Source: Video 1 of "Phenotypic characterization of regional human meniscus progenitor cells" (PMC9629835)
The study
The authors isolate cells from the inner avascular and outer vascular zones of human lateral meniscus and from articular cartilage of the same donors, using brief (20 min) adhesion to fibronectin to select candidate progenitors, and compare these with unselected mixed cells.

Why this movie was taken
It is a representative recording of one colony of fibronectin-selected avascular meniscal cells (label PAvas), apparently from donor 3 (60-year-old woman, knee replacement). Cells were seeded at low density in six-well plates and filmed after 3 days of culture on a Cell-IQ phase contrast live imaging platform. No fluorescent marker is used; the image is greyscale phase contrast, single panel. The methods state one image every 30 min for 48 h; the file has more frames than this implies, so the time per video frame is unsure. No clock or scale bar is visible in the supplied frames.

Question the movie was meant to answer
How do the number, arrangement and shape of the cells in this colony behave over the recording?

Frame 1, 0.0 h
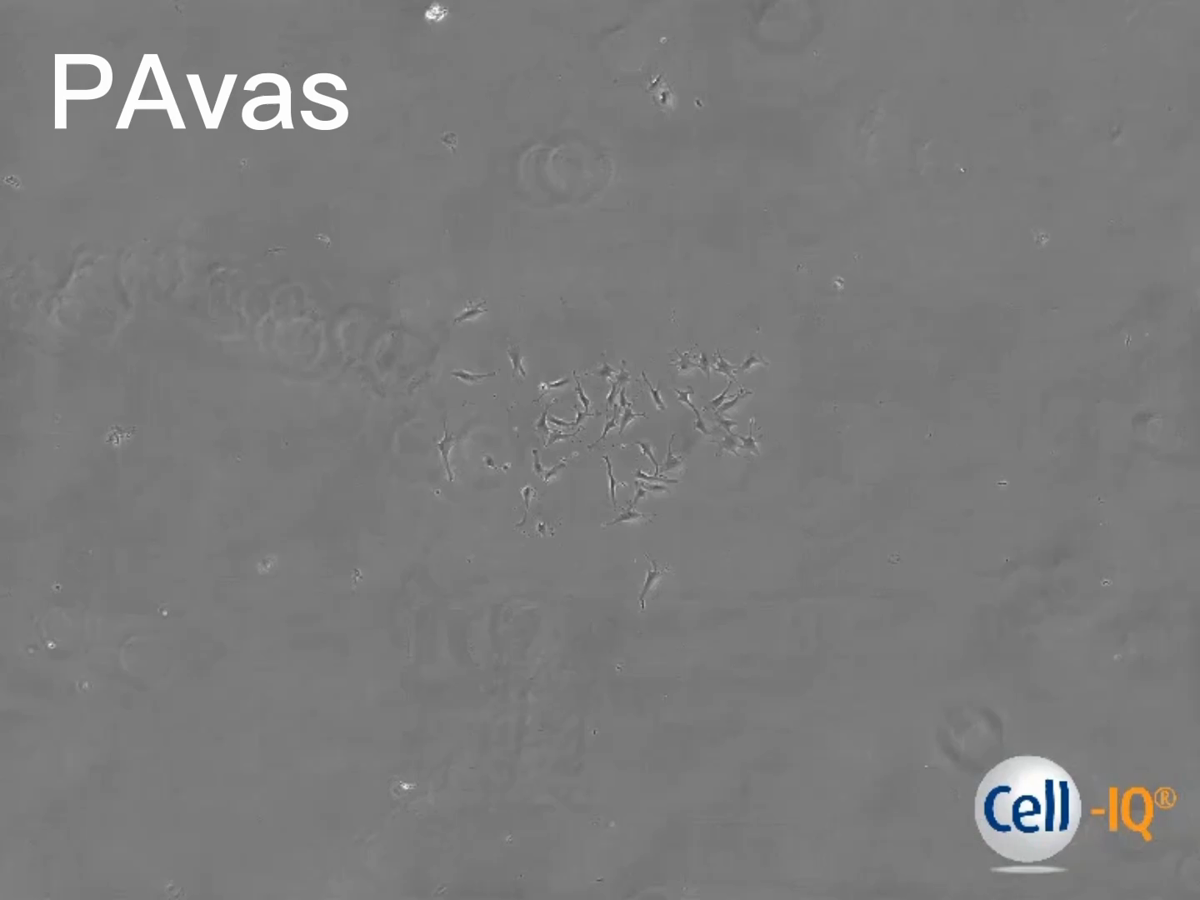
The colony consists of meniscal cells from the inner avascular zone that attached to fibronectin within 20 minutes, a step that favours cells with ready fibronectin-binding integrins, chiefly α5β1 in other work, and so enriches for candidate progenitors. In the tissue such cells sit in a collagen and proteoglycan matrix; on plastic, cells of this kind typically spread, pull on focal adhesions, crawl by actin-driven protrusion, and round up briefly to divide. The recording tests whether they keep proliferating, and whether the offspring stay together, scatter or change shape.

At the start, roughly 40 cells form a loose island with empty substrate all around, which fits local proliferation from one or a few founders. A single founder would need more than five doublings in three days, so several founders or some immigration remain possible. The cells are already well attached and polarised: most are slender spindles or small stars with two or more fine processes, and some touch at their tips while most keep gaps between them. A few cells lie apart at the margin, probably having migrated outward. Nothing here is confluent, so space should not yet limit division. Phase contrast shows shape only, and cannot confirm progenitor identity.

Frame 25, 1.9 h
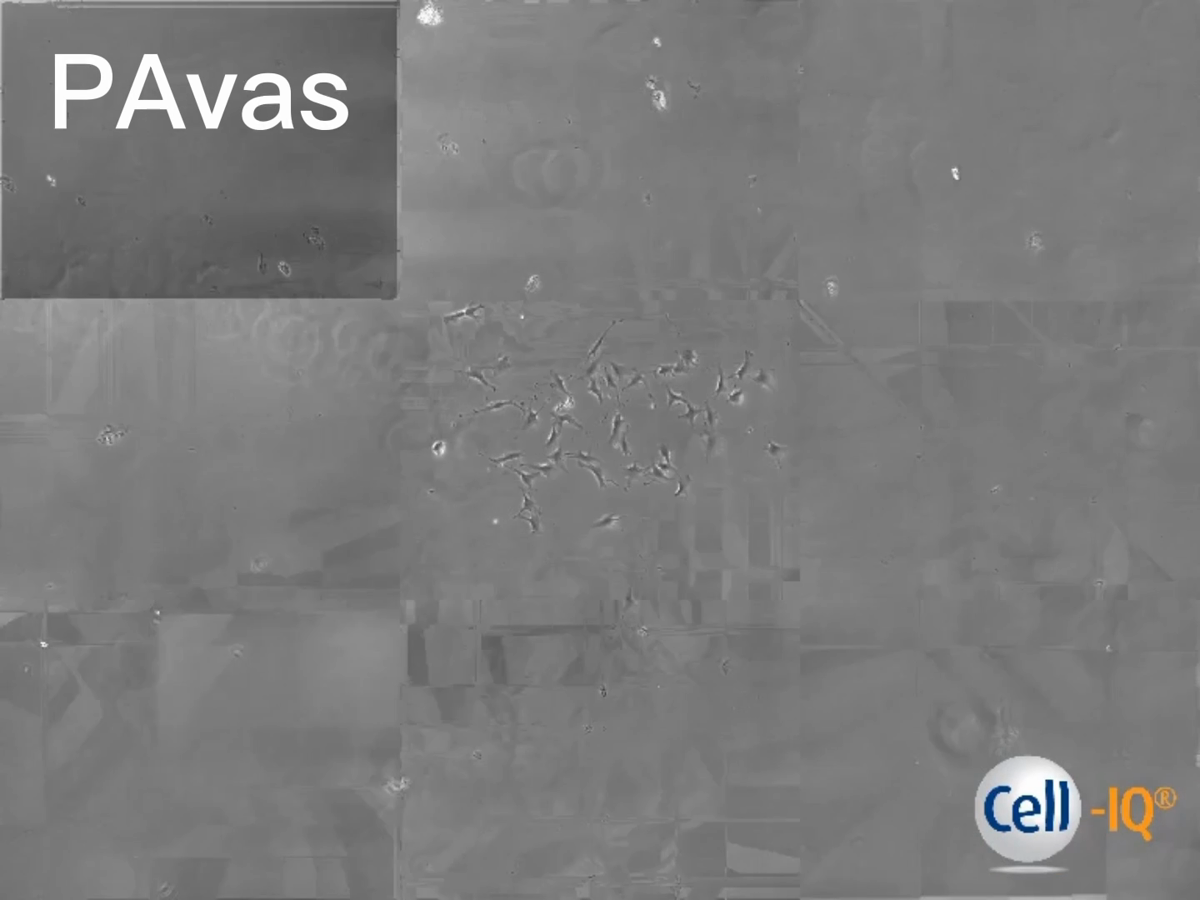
The colony is already dividing while it rearranges by individual crawling. Near its far flank one interior cell becomes two touching bright bodies at 1.3 h and respreads as flattened cells by 1.6 h; a second rounds at about 1.6 h and is replaced by spindles by 1.9 h. This is what mitosis would produce, as focal adhesions are dismantled, the cortex contracts and the daughters reattach.

On the opposite margin a stretched, branched cell draws in its processes from about 1.3 h and is compact, round and bright at 1.9 h, probably entering mitosis too, though detachment or death looks similar until daughters appear. A textured bright clump inside the island is probably not a dividing cell, since it drifts across without attaching.

Meanwhile the spindles have turned, shifted and exchanged neighbours, so the original clusters are replaced by short chains and open gaps. This fits actin-driven protrusion at one end with adhesion release at the other, and suggests weak or transient cell-cell attachments. The footprint has changed little, and cell number is still in the mid-forties. The abrupt background patchwork is image stitching, not a change in the cells.

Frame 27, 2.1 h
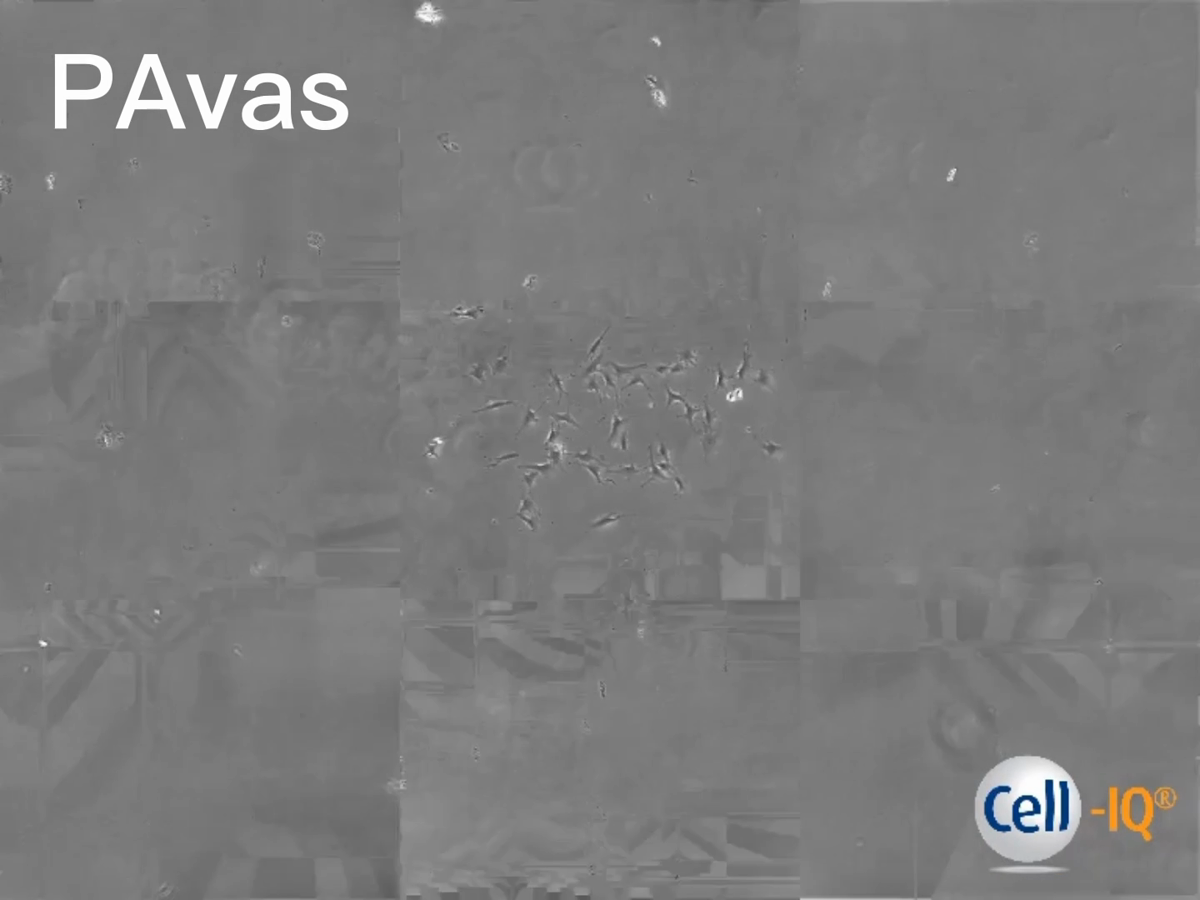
Cell division now looks like the best explanation for at least one of the rounded cells. On one side of the island, a compact bright cell at 1.9 h has become two bright, rounded bodies lying side by side. This is what cytokinesis would produce: an actomyosin ring pinches the rounded cell in two, and the daughters stay round until they rebuild focal adhesions and flatten.

On the opposite side, the isolated cell just outside the island changes from a smooth sphere to an uneven, lobed shape with bright and dark parts. It may also be splitting or starting to respread, but membrane blebbing in a dying cell could look similar. Respreading and migration of two bodies would settle both cases.

The other spindles have only shifted and turned slightly, and the island keeps its outline. Any gain is one or two cells. With two divisions already finished in the previous hour and two now under way among about 45 cells, divisions are scattered in place but coming close together in time.

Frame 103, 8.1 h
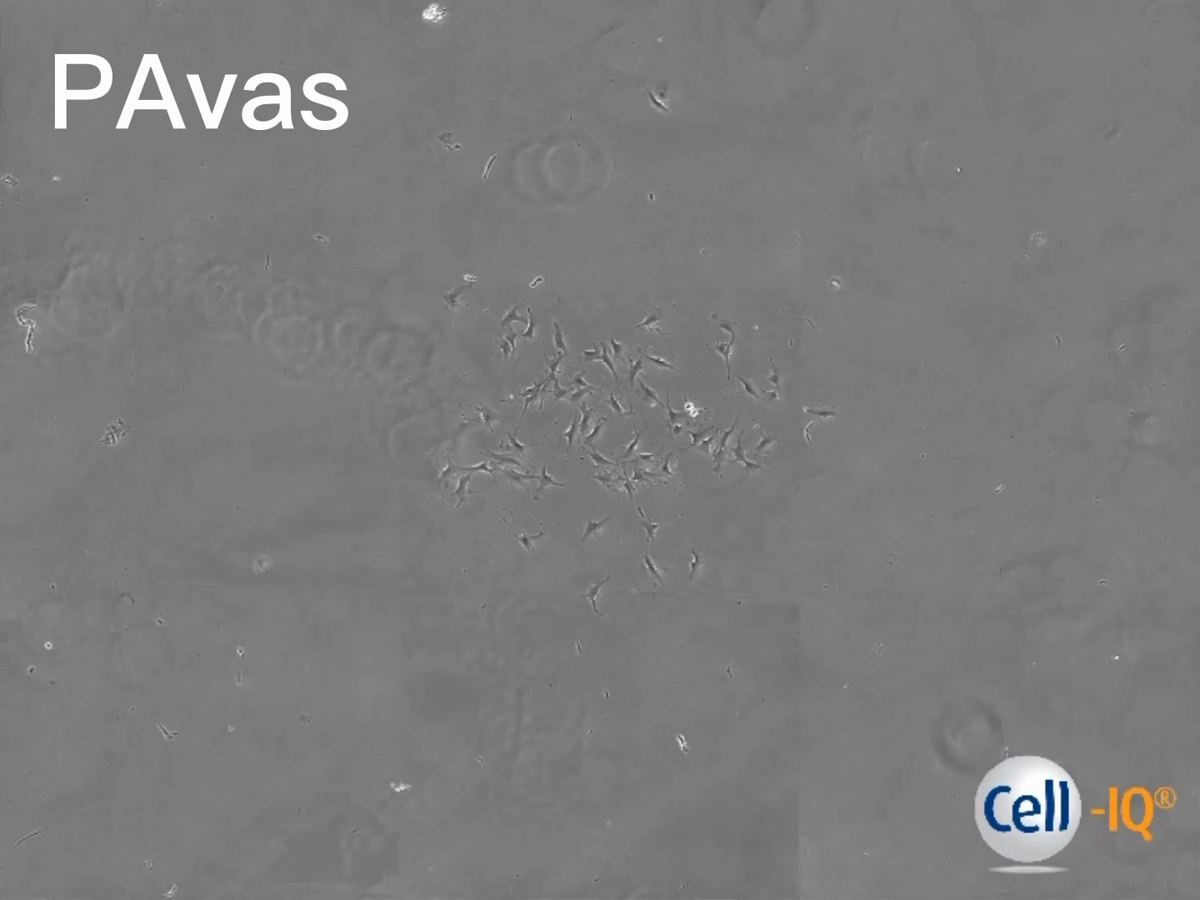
The colony opens with a burst of division and then quietens. About nine cells round between 1.9 and 3.1 h, roughly a fifth of those present, including lone cells on open substrate below the island; only about seven more do so over the next five hours. The lobed cell at the margin becomes two attached cells by 2.2 h, and the pair on the opposite side gives two spindles at the same time, so these were divisions and not deaths. Another round cell appears centrally at 4.1 h and is gone by 5.1 h, and a new bright pair, probably daughters, is present at 8.1 h.

Attached cells rise from the low forties to about 60. Spindles and stars move beyond the former edge, so the occupied area grows by about 40 to 50 per cent, as fast as the number, and the spacing between neighbours hardly changes. Dispersal therefore keeps pace with division. Cells still turn and swap neighbours, with no common alignment or change of shape.

On the labelled clock this is a doubling in roughly 15 to 17 hours. The bright, rounded phase usually lasts only 10 to 20 labelled minutes, whereas mitosis averages 45 min across several human and mouse cell lines (PMC5077699), so the clock probably runs short.

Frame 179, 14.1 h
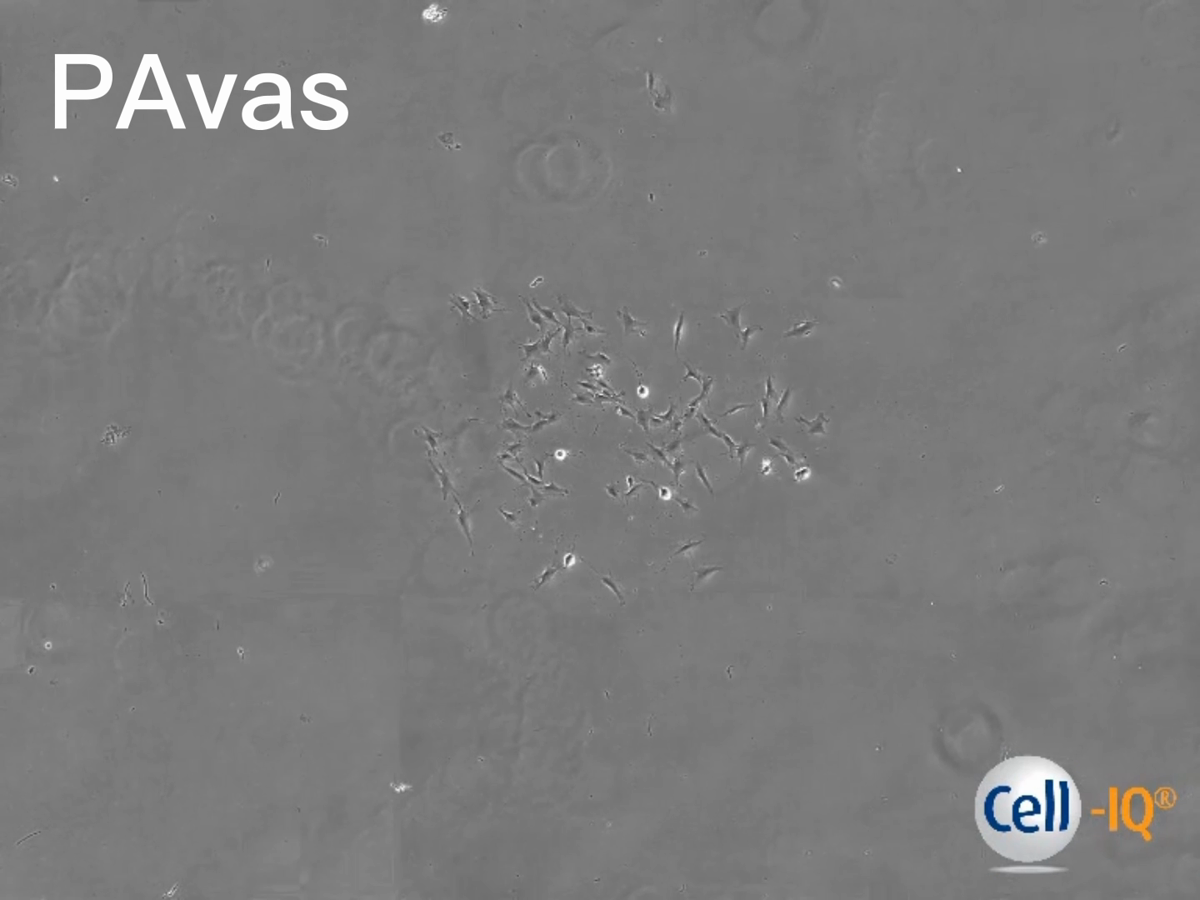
The colony is entering its busiest spell of simultaneous cell rounding so far, probably a wave of mitosis. Until about 12 h usually none to two cells or pairs are rounded at a time, and each is gone within an hour. At 12.2 h three sites are rounded together, rounding nearly ceases from 12.9 to 13.8 h, and at 14.1 h six or seven bright, compact cells are scattered through the island, some lobed as if splitting. Their neighbours remain spread, which argues against general detachment, but death is not excluded until daughters flatten.

This second burst follows the opening one by about 12 labelled hours, with a quieter spell between. Shared ancestry could keep some cell cycles in step, though chance clustering is possible. Attached cells now number about 80, up by roughly a third since 8.1 h.

Migration continues to remodel the island, opening interior gaps, while cells at one edge have become a slender end-to-end chain. This alignment is local; elsewhere spindles and stars point in mixed directions.

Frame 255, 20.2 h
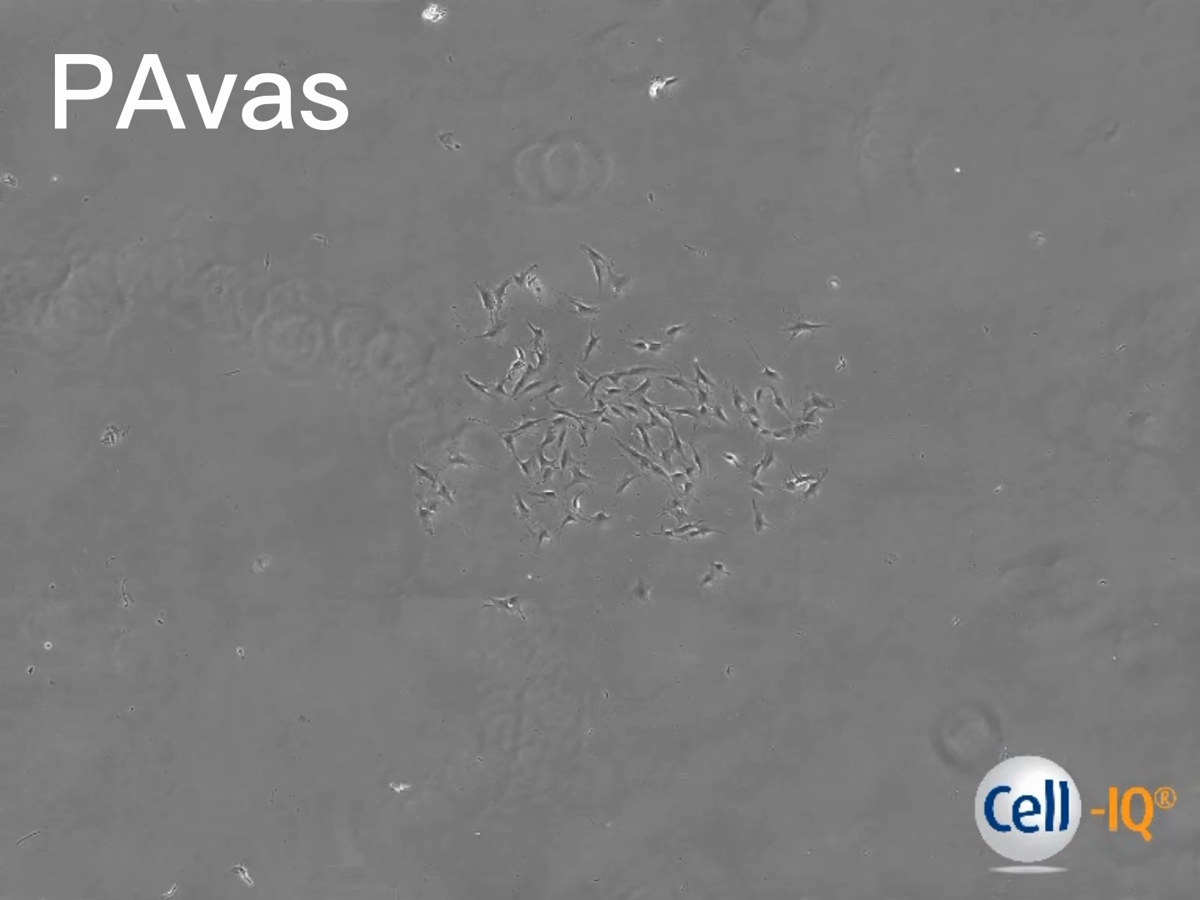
The rounding wave ended in attachment rather than cell loss, so mitosis is its best explanation. The rounded cells of 14.1 h have split and flattened by about 14.6 h, and four or five further cells round between 14.6 and 15.2 h before these too respread. At the lower margin, one is replaced by two small attached cells side by side, and short spindles occupy the place of the two on the far flank. Rounding then eases to about one to three sites at a time, including several cells near 15.8 h and a bright pair below the island at 16.1 h. A rounded cell lasts only 10 to 20 labelled minutes, so hourly views miss most divisions.

The colony now has roughly 105 to 110 attached cells. Its footprint has grown by less than a fifth while cell number rose by over a third, so much of the gain packs the interior. From 18.2 h, central spindles form short streams and arcs, probably because crowded elongated cells turn along their neighbours as they collide. The earlier edge chain has broken into a loose cluster, showing that such alignment is reversible. Stars and lone migrants persist, with no colony-wide shape change.

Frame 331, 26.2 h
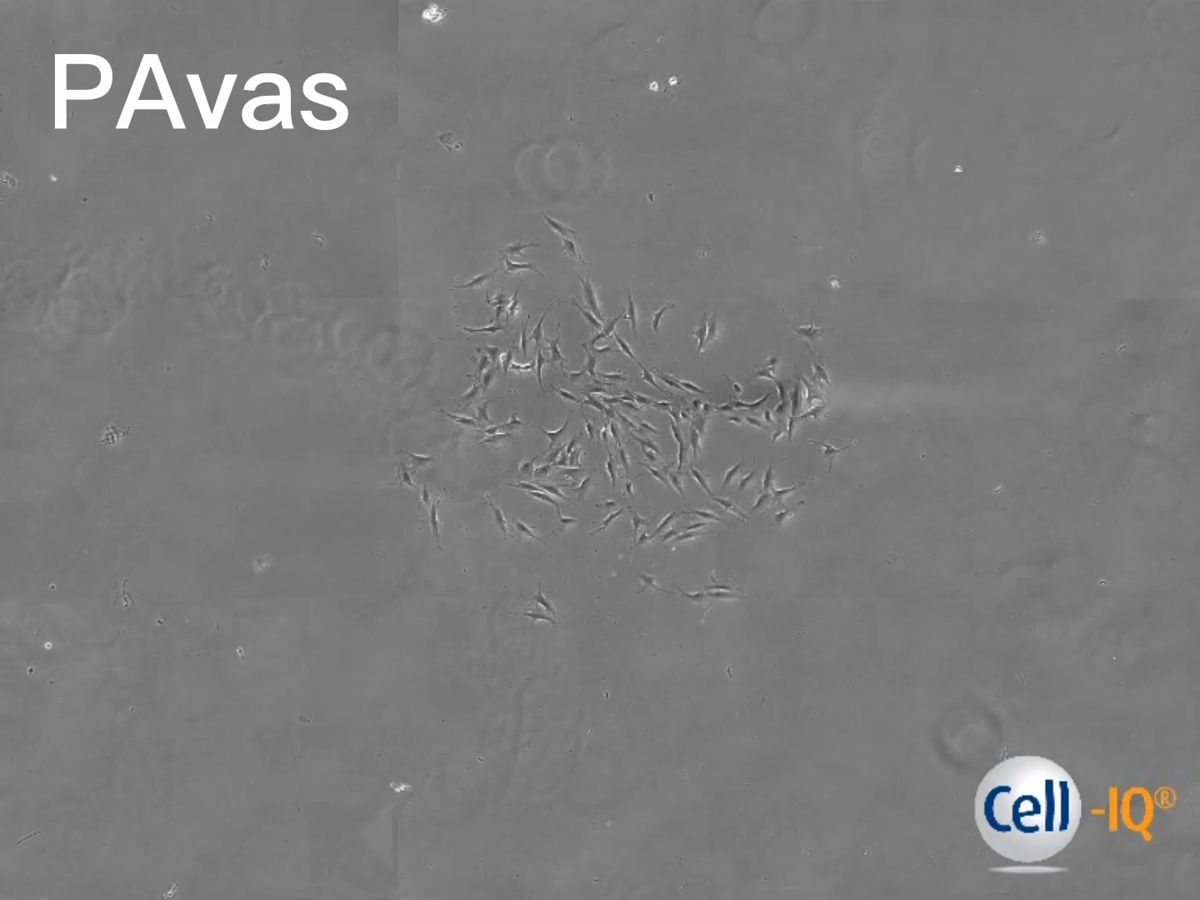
The colony keeps dividing, at a gentler pace than in the 14 h wave, while its crowded centre becomes more orderly. Mitotic rounding stays scattered: three sites at 21.2 h, one bright pair at 22.2 h, two sites at 24.2 h and a pair on the flank at 26.2 h. An isolated cell below the island rounds and splits at about 21.5 h and is followed by short attached spindles, so division does not require dense neighbours. Attached cells number about 130. This gives an average doubling time near 16 h on the labelled clock.

From 23.2 h, central cells become more uniformly spindle-shaped and lie side by side in curved streams, and their local alignment reaches its highest level so far. By 26.2 h these fan in several directions. Probably, collisions and mutual guidance align cells locally, while continued crawling reorients them. Stars and loose clusters persist around the margin, where space is freer. The edge spreads only modestly, with gaps remaining inside, so growth still mainly fills the island.

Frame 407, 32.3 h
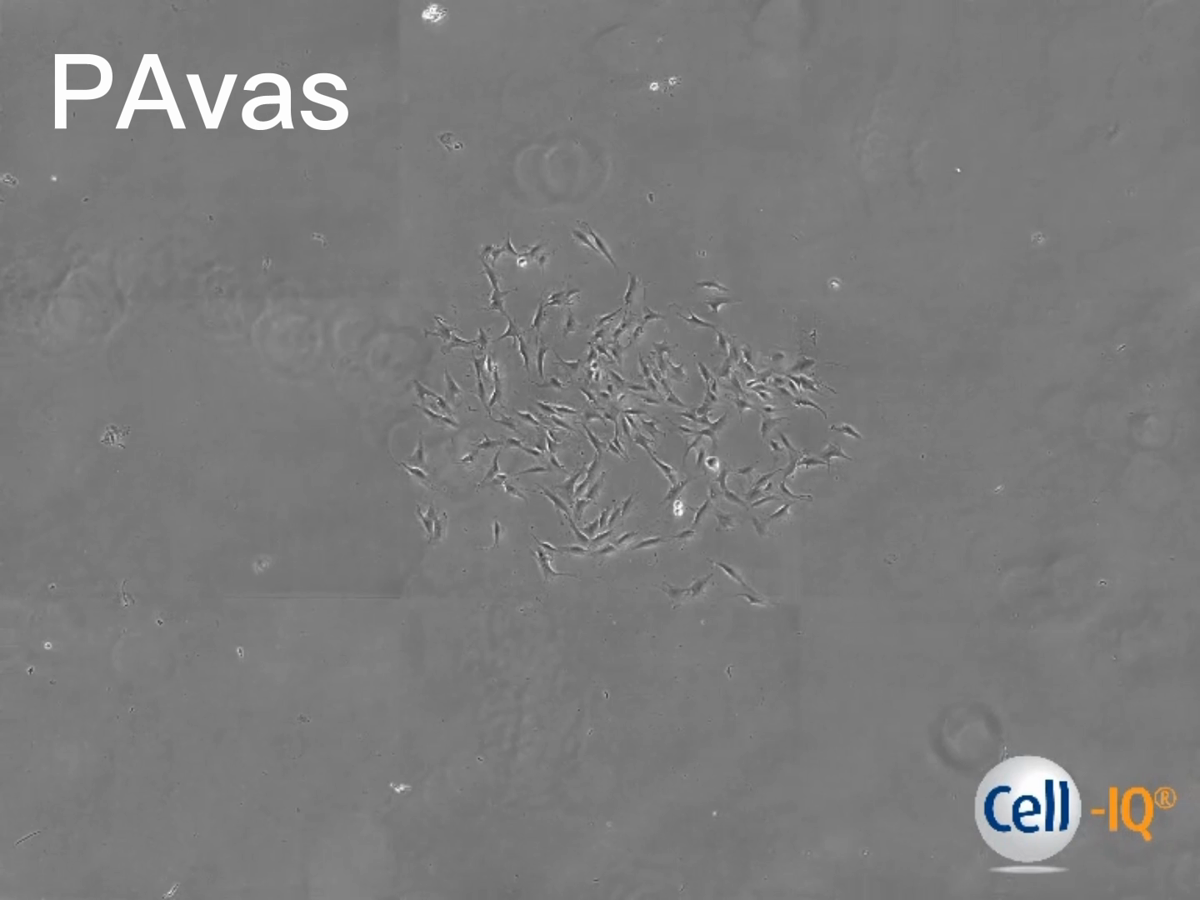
The colony enters another busy spell of division, and the order in its centre proves temporary. About 44 rounding events occur in these six hours, nearly twice the pace per cell of the previous interval, and they come in bursts: six or seven sites at 28.1 h, none obvious at 29.2 h, five or six at 29.7 h and about five at 31.2 h. Most resolve within half an hour. At the upper margin one cell rounds at 30.2 h and respreads by about 30.6 h, but a small neighbour there, perhaps a daughter, stays rounded from about 31 h to 32.3 h.

The fan of parallel spindles is still clear through about 29 h, then bends, and by 32.3 h it has broken into short groups and loops around cell-free gaps. Probably contact guidance aligns neighbours only briefly, and crawling and mitotic rounding, which removes a cell from its stream, disrupt it. Compact clusters on one flank at 30.3 h also loosen within an hour, which fits weak cell-cell adhesion.

Cells now number roughly 165. The footprint widens by only about a tenth. A stray pair below rejoins the lower edge, while a second small group stays apart.

